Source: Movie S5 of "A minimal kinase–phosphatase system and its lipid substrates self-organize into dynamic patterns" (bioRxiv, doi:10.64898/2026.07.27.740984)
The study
The authors purify two Legionella pneumophila proteins, the phosphatidylinositol (PI) 3-kinase MavQ and the PI 3-phosphatase SidP, and put them with ATP on artificial membranes containing PI, to test what this small set of components does without cells or host factors.

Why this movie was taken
It images both proteins together on the same membrane. There are no cells: the membrane is a flat lipid bilayer on a glass coverslip (95% DOPC, 5% PI, trace ATTO 647N PE) under buffer with 10 nM MavQ (25% mEGFP-tagged) and 2 µM SidP (25% Alexa Fluor 568-labelled). ATP was added immediately before imaging. Total internal reflection fluorescence shows signal at or very near the membrane. Left panel: MavQ (orange). Middle: SidP (blue), with the static background (average of all frames) subtracted. Right: overlay. The printed clock runs from 0 to 106 min; about 2 min per frame, inferred from the frame count. Scale bar 50 µm.

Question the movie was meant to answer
How are MavQ and SidP each distributed on the membrane over time after ATP addition, and how do their distributions compare?

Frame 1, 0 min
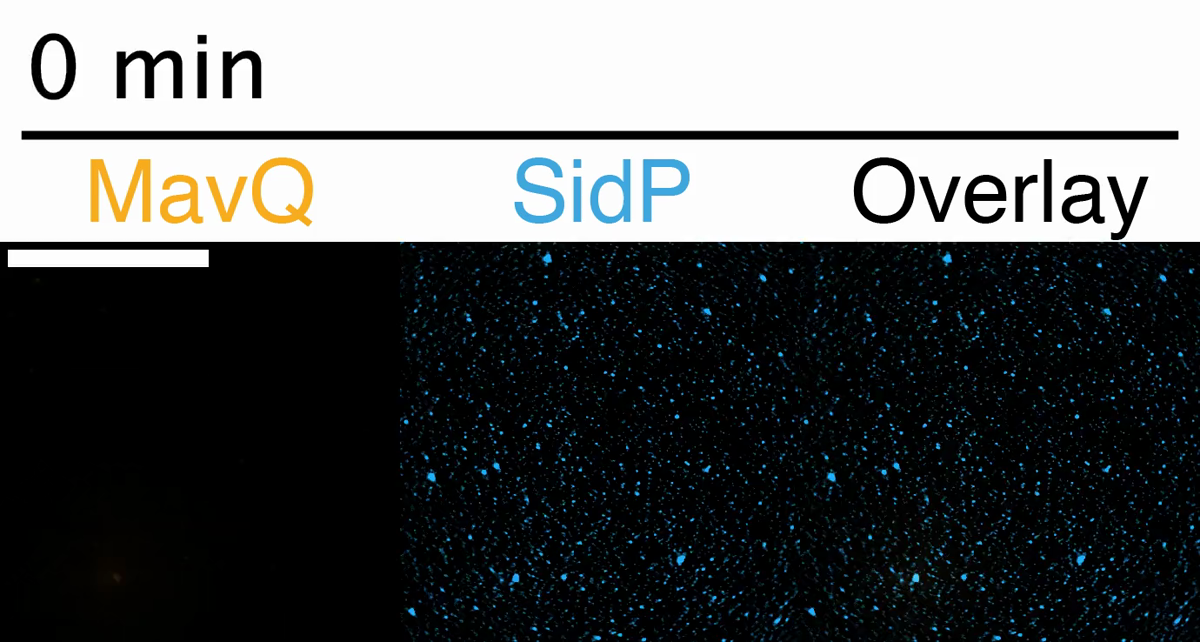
Two opposing Legionella enzymes share a flat, fluid bilayer here. MavQ uses ATP to phosphorylate PI at the 3-position, making PI3P, and SidP removes that phosphate to regenerate PI. Earlier work indicates that MavQ is recruited by its own product, so PI3P could draw in more kinase from solution and amplify itself, while SidP erases the lipid. During infection, Legionella delivers such effectors into the host cell, where they remodel phosphoinositide identity on membranes. With only these two proteins, PI and ATP, the experiment asks whether the balance of synthesis and removal stays uniform or organizes in space and time, and whether SidP follows MavQ. Because SidP is in 200-fold molar excess, MavQ would probably need strong local recruitment to gain ground.

Just after ATP addition, the membrane holds almost no MavQ: its channel is nearly dark apart from one faint spot with a weak halo, too little to call a nucleation site. That fits a bilayer with little or no PI3P yet. SidP appears as scattered puncta without larger-scale order. These may be protein clusters or adsorbed material, and subtracting the all-frame average hides any constant SidP layer, so they do not yet show recruitment to PI3P.

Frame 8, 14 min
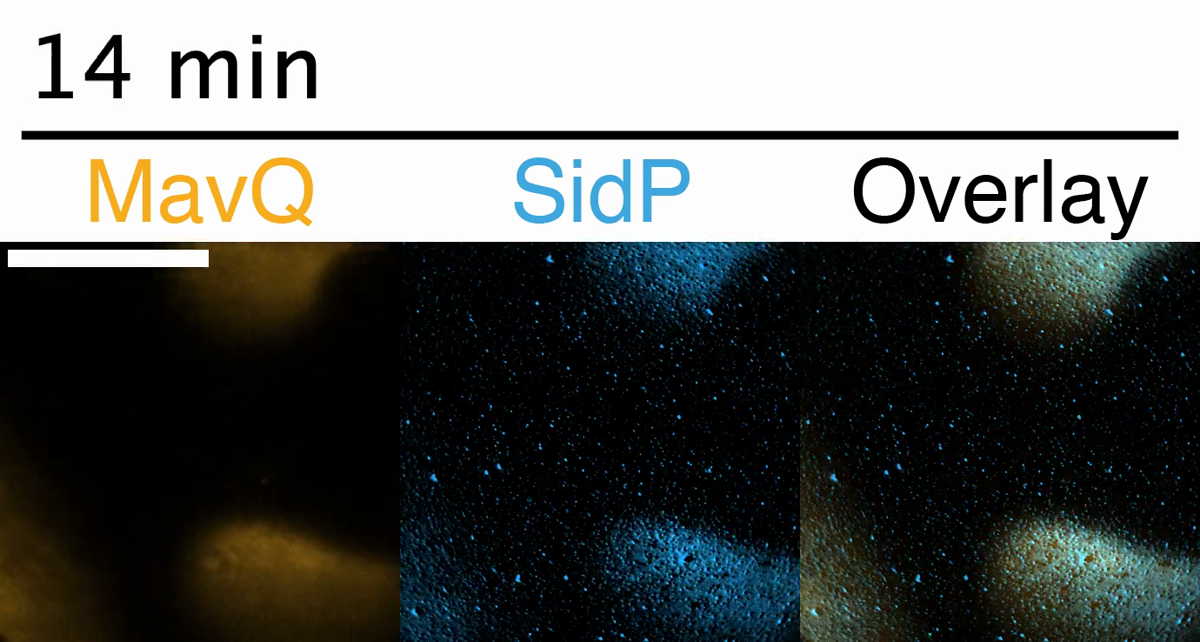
MavQ and SidP have organized into travelling domains, so the kinase–phosphatase balance is not uniform. By 2 min a diffuse MavQ patch arises around the early faint spot, with SidP rising in a smaller area at its centre. By 4 min that centre has lost both proteins, leaving a weak MavQ band, with almost no added SidP, that moves outward. I was too cautious about that spot: it was probably where the first wave began. By 8 min the band's right limb turns back into cleared membrane, and by 10 min it has broken into an upper and a lower domain, while a separate wave enters from the left.

By 14 min SidP clearly follows MavQ, as broad domains over its puncta, but the overlap is offset. MavQ extends ahead at the diffuse advancing edge, whereas SidP is richer behind it, up to a sharper trailing edge where both disappear. The first band lacked this order: at 6-8 min its receding inner edge was SidP-poor. Probably MavQ amplifies PI3P at the front, SidP accumulates with a delay, and its dephosphorylation then strips the product and releases both proteins, regenerating PI for another wave. PI3P is unlabelled here, so this cycle is inferred. It fits the same study's companion recordings, in which a PI3P probe tracks MavQ (Movie S11) and MavQ without SidP spreads over the membrane without clearing (Movie S3).

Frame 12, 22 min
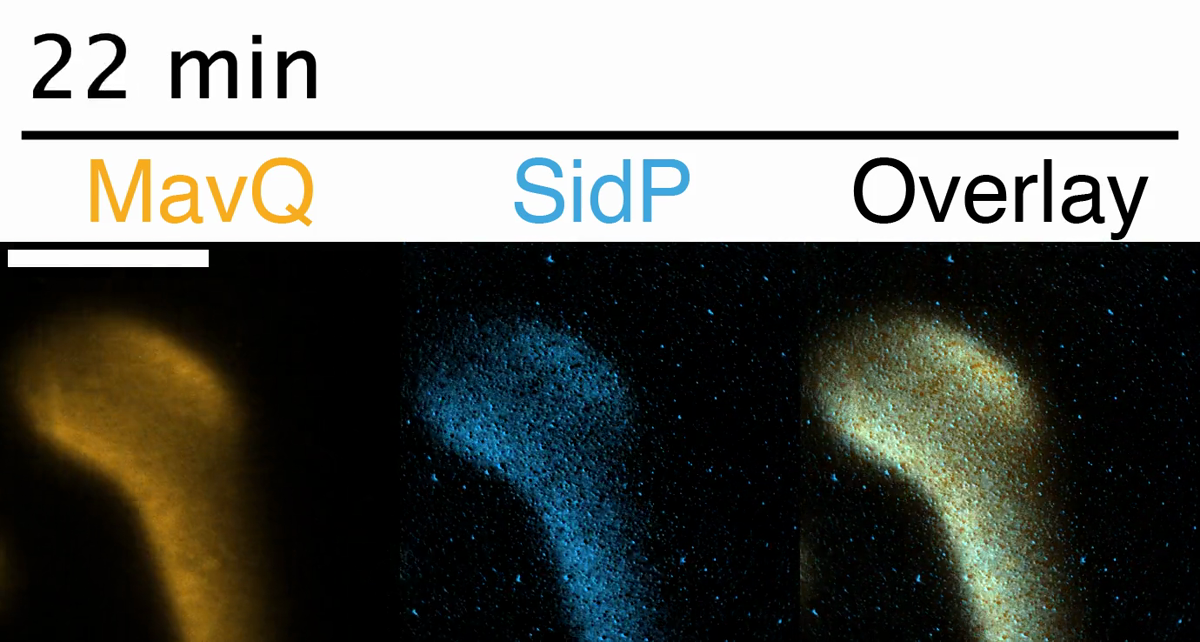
MavQ and SidP waves now collide and fuse instead of passing through each other. The wave entering from the left becomes a band about 20-25 µm wide that clears behind itself by 18 min and advances at roughly 5 µm/min. Meanwhile the upper domain shrinks to an isolated patch, then moves toward that band with MavQ leading. Faint MavQ bridges the gap at 20 min, and by 22 min both proteins fill it. Probably PI3P diffusing ahead of each front helps recruit MavQ into the intervening PI-rich membrane until the two feedback zones join.

SidP remains concentrated toward the band's sharp inner edge, where both proteins disappear, strengthening the case for delayed removal. Neither wave emerges on the far side, as expected if recently cleared membrane is briefly refractory, although that is still a guess. Faint MavQ at the left margin of the cleared zone hints at another wave. The lower domain has left the field or dissolved.

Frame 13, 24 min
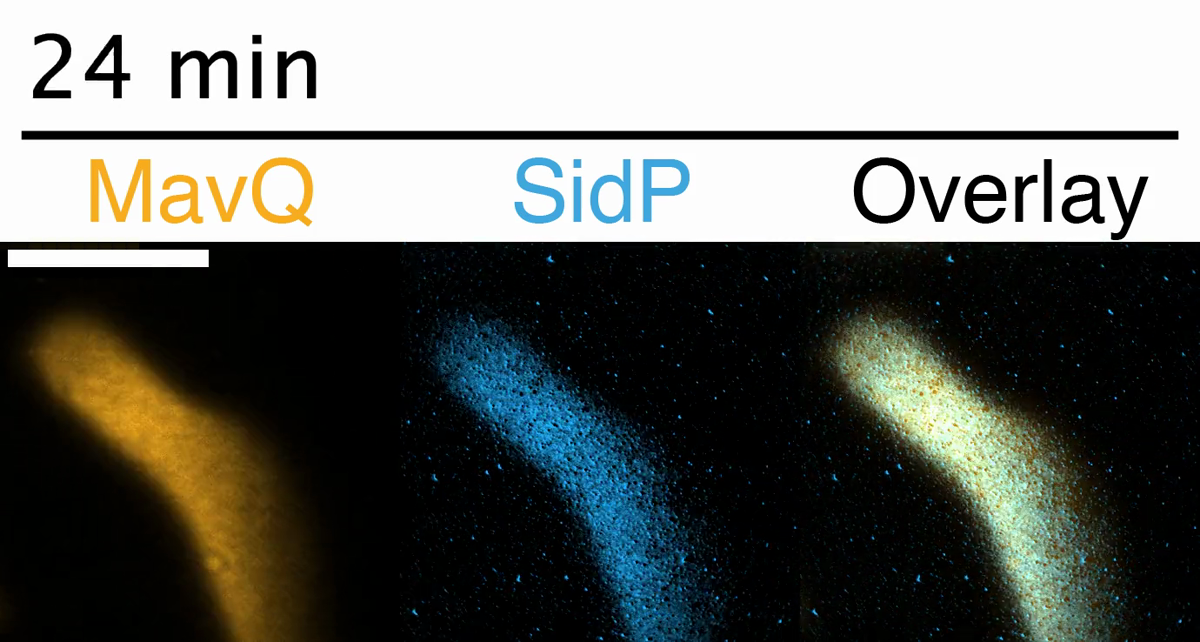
The collision zone is now being squeezed from both sides, while the lower arm of the band keeps travelling. Where the two waves met, MavQ and SidP withdraw from the upper right edge as well as the inner edge, each by roughly 10 µm in 2 min, so the broad head shrinks to a bar. Both proteins are dense across that bar and overlap more closely than before. This is what two trailing edges closing on each other should look like: with no unmodified PI membrane left between them, MavQ has no fresh front to feed, and SidP probably catches up and removes PI3P from both flanks.

The lower arm still advances into clear membrane at about 5-6 µm/min, with a diffuse MavQ margin ahead of SidP, so the lag persists wherever a front remains free. The faint MavQ at the left margin has weakened rather than grown, so my hint of another wave is not yet supported.

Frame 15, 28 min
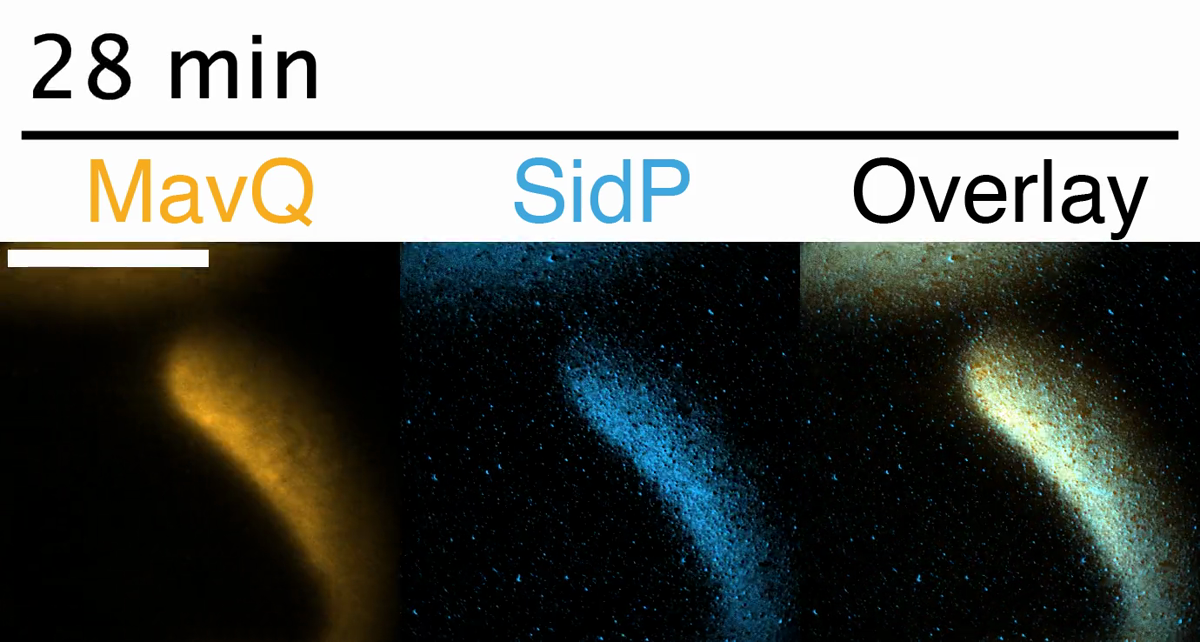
The merged band has regained a travelling front, so the collision shortened the wave without ending it. At first the squeeze continues: by 26 min the free end is a narrow tip, rich in both proteins. By 28 min MavQ spreads diffusely from the band's upper right flank onto membrane cleared only minutes before, while MavQ and SidP stay dense along the sharp inner edge. My idea that the collision left the band no fresh front needs correcting: any refractory period there is brief, probably just long enough for SidP to regenerate PI.

The free end retreats roughly 35 µm in 4 min, faster than the fronts advance. Local SidP activity probably removes PI3P there faster than MavQ can renew it.

A second wave enters from the top by 26 min and advances about 5 µm/min, its faint MavQ fringe ahead of SidP. The same order recurs in an independent wave, supporting delayed SidP recruitment. Faint MavQ at the left margin never developed.

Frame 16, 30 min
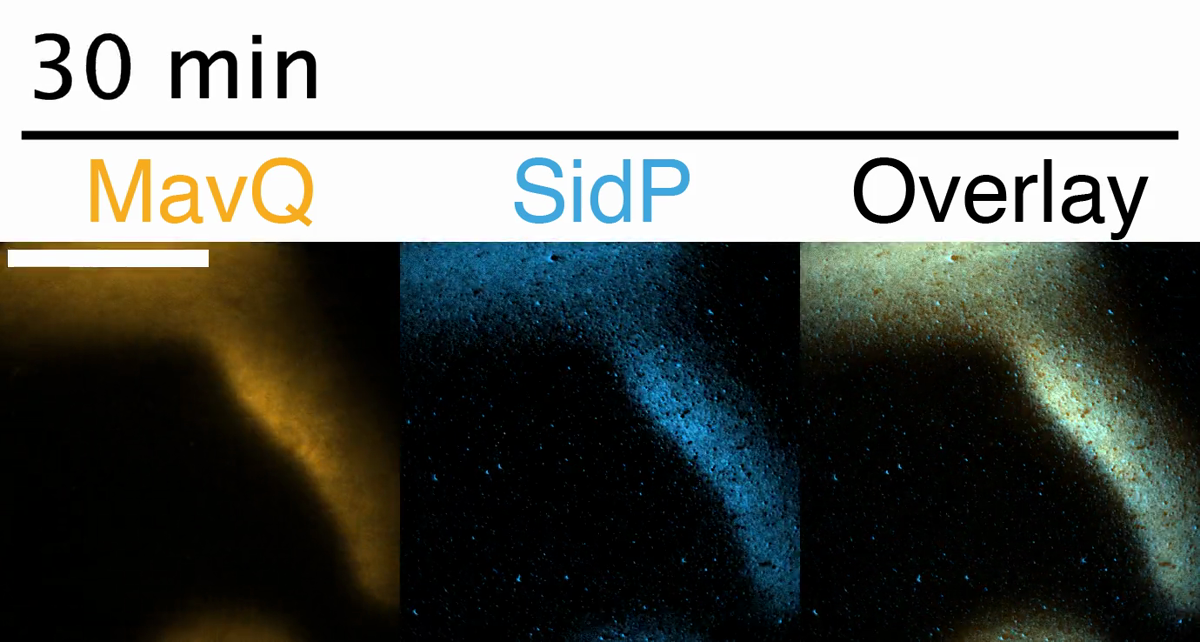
The top wave has captured the band's free end, so MavQ and SidP now form one continuous, bent domain. MavQ and fainter SidP fill the gap that separated them at 28 min, and the join is relatively MavQ-rich, as expected if synthesis reaches new membrane first. As in the earlier collision, PI3P from both sides probably pushed the strip between them over the threshold for MavQ self-recruitment, this time connecting an end that had been shrinking.

The two sides of the bend behave differently. The top wave still advances at roughly 4-5 µm/min with a MavQ fringe ahead of SidP, while the band's sharp inner edge clears both proteins and follows its outer front at a similar pace. A front and a trailing edge therefore meet at the corner.

A domed MavQ patch with weaker SidP inside it also appears at the lower border, on membrane that the band had cleared. That membrane is evidently excitable again, although the wave's origin lies out of view.

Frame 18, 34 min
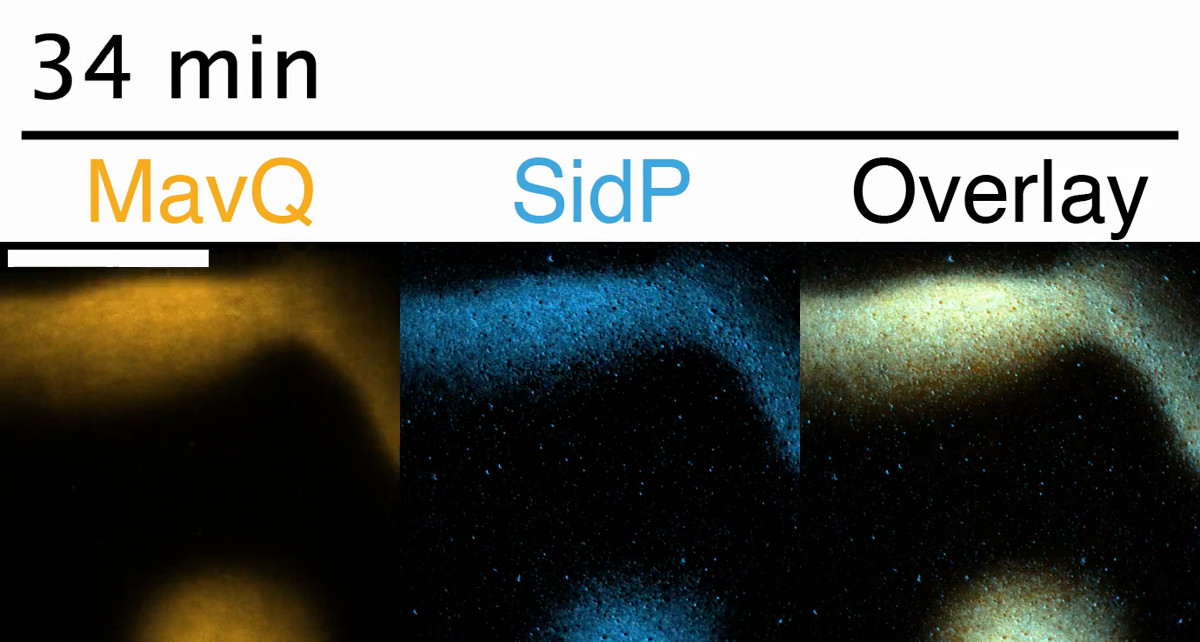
The joined domain now works as one band whose two arms run in opposite directions. On the left arm, MavQ still leads into the cleared centre at about 4 µm/min as a diffuse, SidP-poor fringe. The rear of this wave, out of view until now, has come in from the top, with both proteins dense up to a sharp edge and cleared membrane beyond it. That completes a front-to-back profile about 30-35 µm wide and again fits delayed PI3P removal. MavQ itself is densest near the rear, so SidP probably overtakes a still-rich MavQ layer rather than a fading one.

Polarity flips at the bend: on the right arm the inner edge is the trailing one, and it moves outward at roughly 5-6 µm/min, carrying the corner with it. Such a switch point could seed a rotating wave, but no rotation is visible yet.

The lower dome has grown by roughly 10 µm and filled with SidP behind its MavQ rim. It advances more slowly, perhaps because PI3P dilutes as it spreads from a convex front.

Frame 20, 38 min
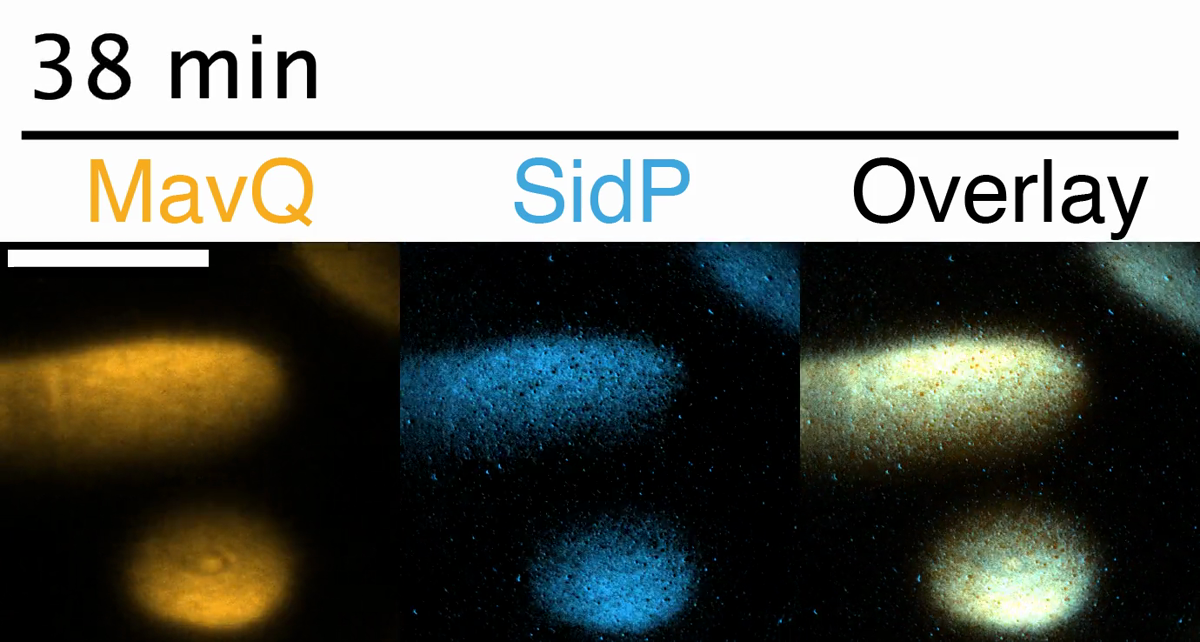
Clearing of both proteins from two flanks, probably driven by SidP activity, has cut the joined domain in two. By 36 min the bend has thinned to a neck, with the top wave's rear closing from one side and the right arm's inner edge from the other. By 38 min MavQ and SidP are both gone there. As in the earlier squeeze, PI3P removal from two flanks probably outpaced MavQ's renewal. The single band I described was therefore transient, and its bend broke instead of seeding a rotating wave.

The right arm leaves through the upper corner, relatively SidP-rich. The left arm ends bluntly but still advances at about 4 µm/min, with MavQ leading and both proteins dense at the rear.

The lower dome proves to be a compact travelling patch, about 40 by 30 µm: its rear has entered view, dense in both proteins, while diffuse MavQ leads toward the band. The two MavQ fronts now face each other across only about 10 µm of probably PI-rich membrane.

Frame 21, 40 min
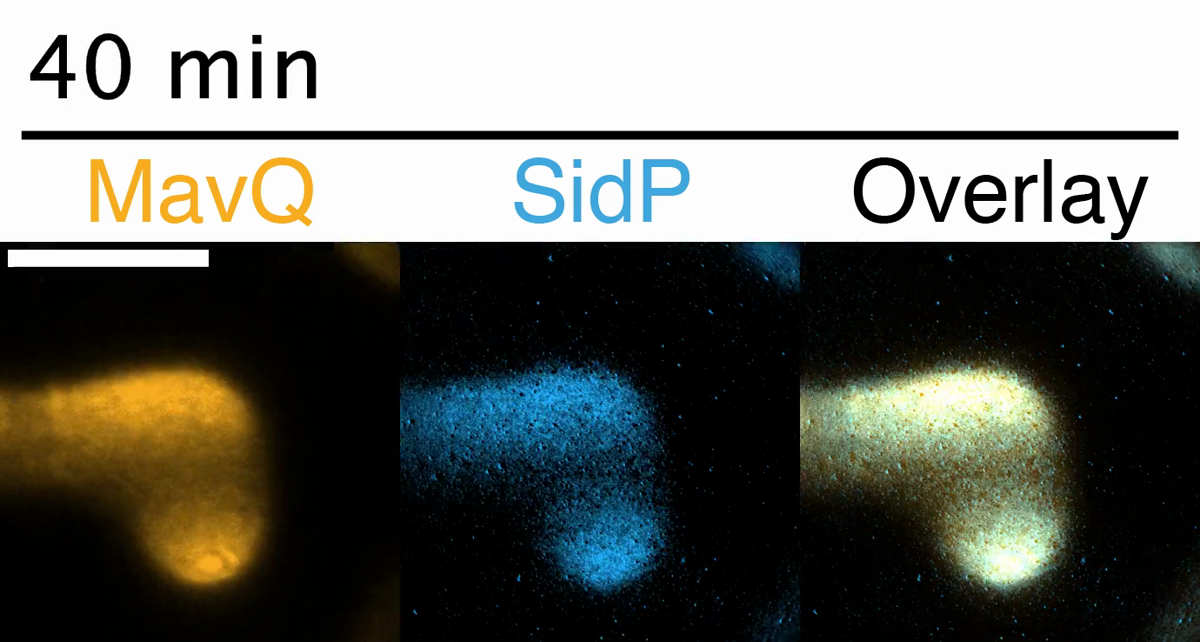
The band and the lower patch have fused head-on, so MavQ and SidP now form a hooked domain. The roughly 10 µm strip between their fronts has filled within 2 min. The bridge is MavQ-rich with thinner SidP, the same order as in the earlier fusions and consistent with PI3P from both sides tipping shared PI-rich membrane into MavQ self-recruitment before SidP builds up.

The rears keep closing in: the band's moves inward at about 4 µm/min and the patch's at about 5 µm/min, both still dense in the two proteins. The band's blunt end also draws back by several micrometres and the patch narrows, so SidP is probably eroding the flanks too. MavQ still leads only along the open left side, including the crook of the hook.

The bright spot and ring inside the patch are not a MavQ structure of this wave: the same ring showed at the same place when earlier waves crossed it (14 and 22-24 min), so it is probably a fixed optical or surface blemish lit by MavQ. SidP puncta hold their positions while the domain moves, so the pattern probably travels by local binding and release rather than bulk drift. Faint MavQ and SidP at the lower right corner may be another wave arriving.

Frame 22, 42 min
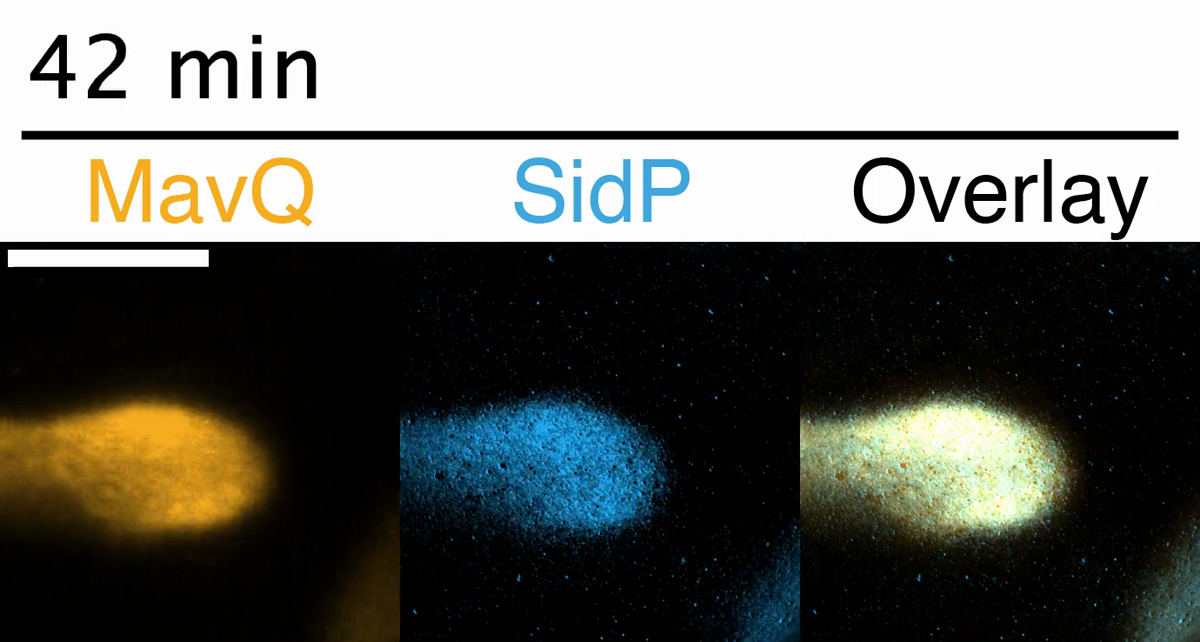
SidP has caught up inside the fusion, turning the hook into a compact, rounded head in which both proteins overlap almost throughout. The bridge was MavQ-rich and SidP-poor at 40 min. SidP now fills it nearly evenly while MavQ there has also risen, so the phosphatase lags by about one frame and arrives before the kinase leaves.

The two rears are converging on this head, the band's at about 4 µm/min and the former patch's at roughly 6-7 µm/min, each still dense in both proteins. As in the first collision, little unmodified PI probably remains between the rears, which would leave SidP free to close in from both sides. MavQ still leads, with a SidP-poor fringe, along the open lower left side.

The signal at the lower right corner is indeed another wave, its diffuse MavQ margin extending ahead of SidP onto cleared membrane. The old right arm has left the field.

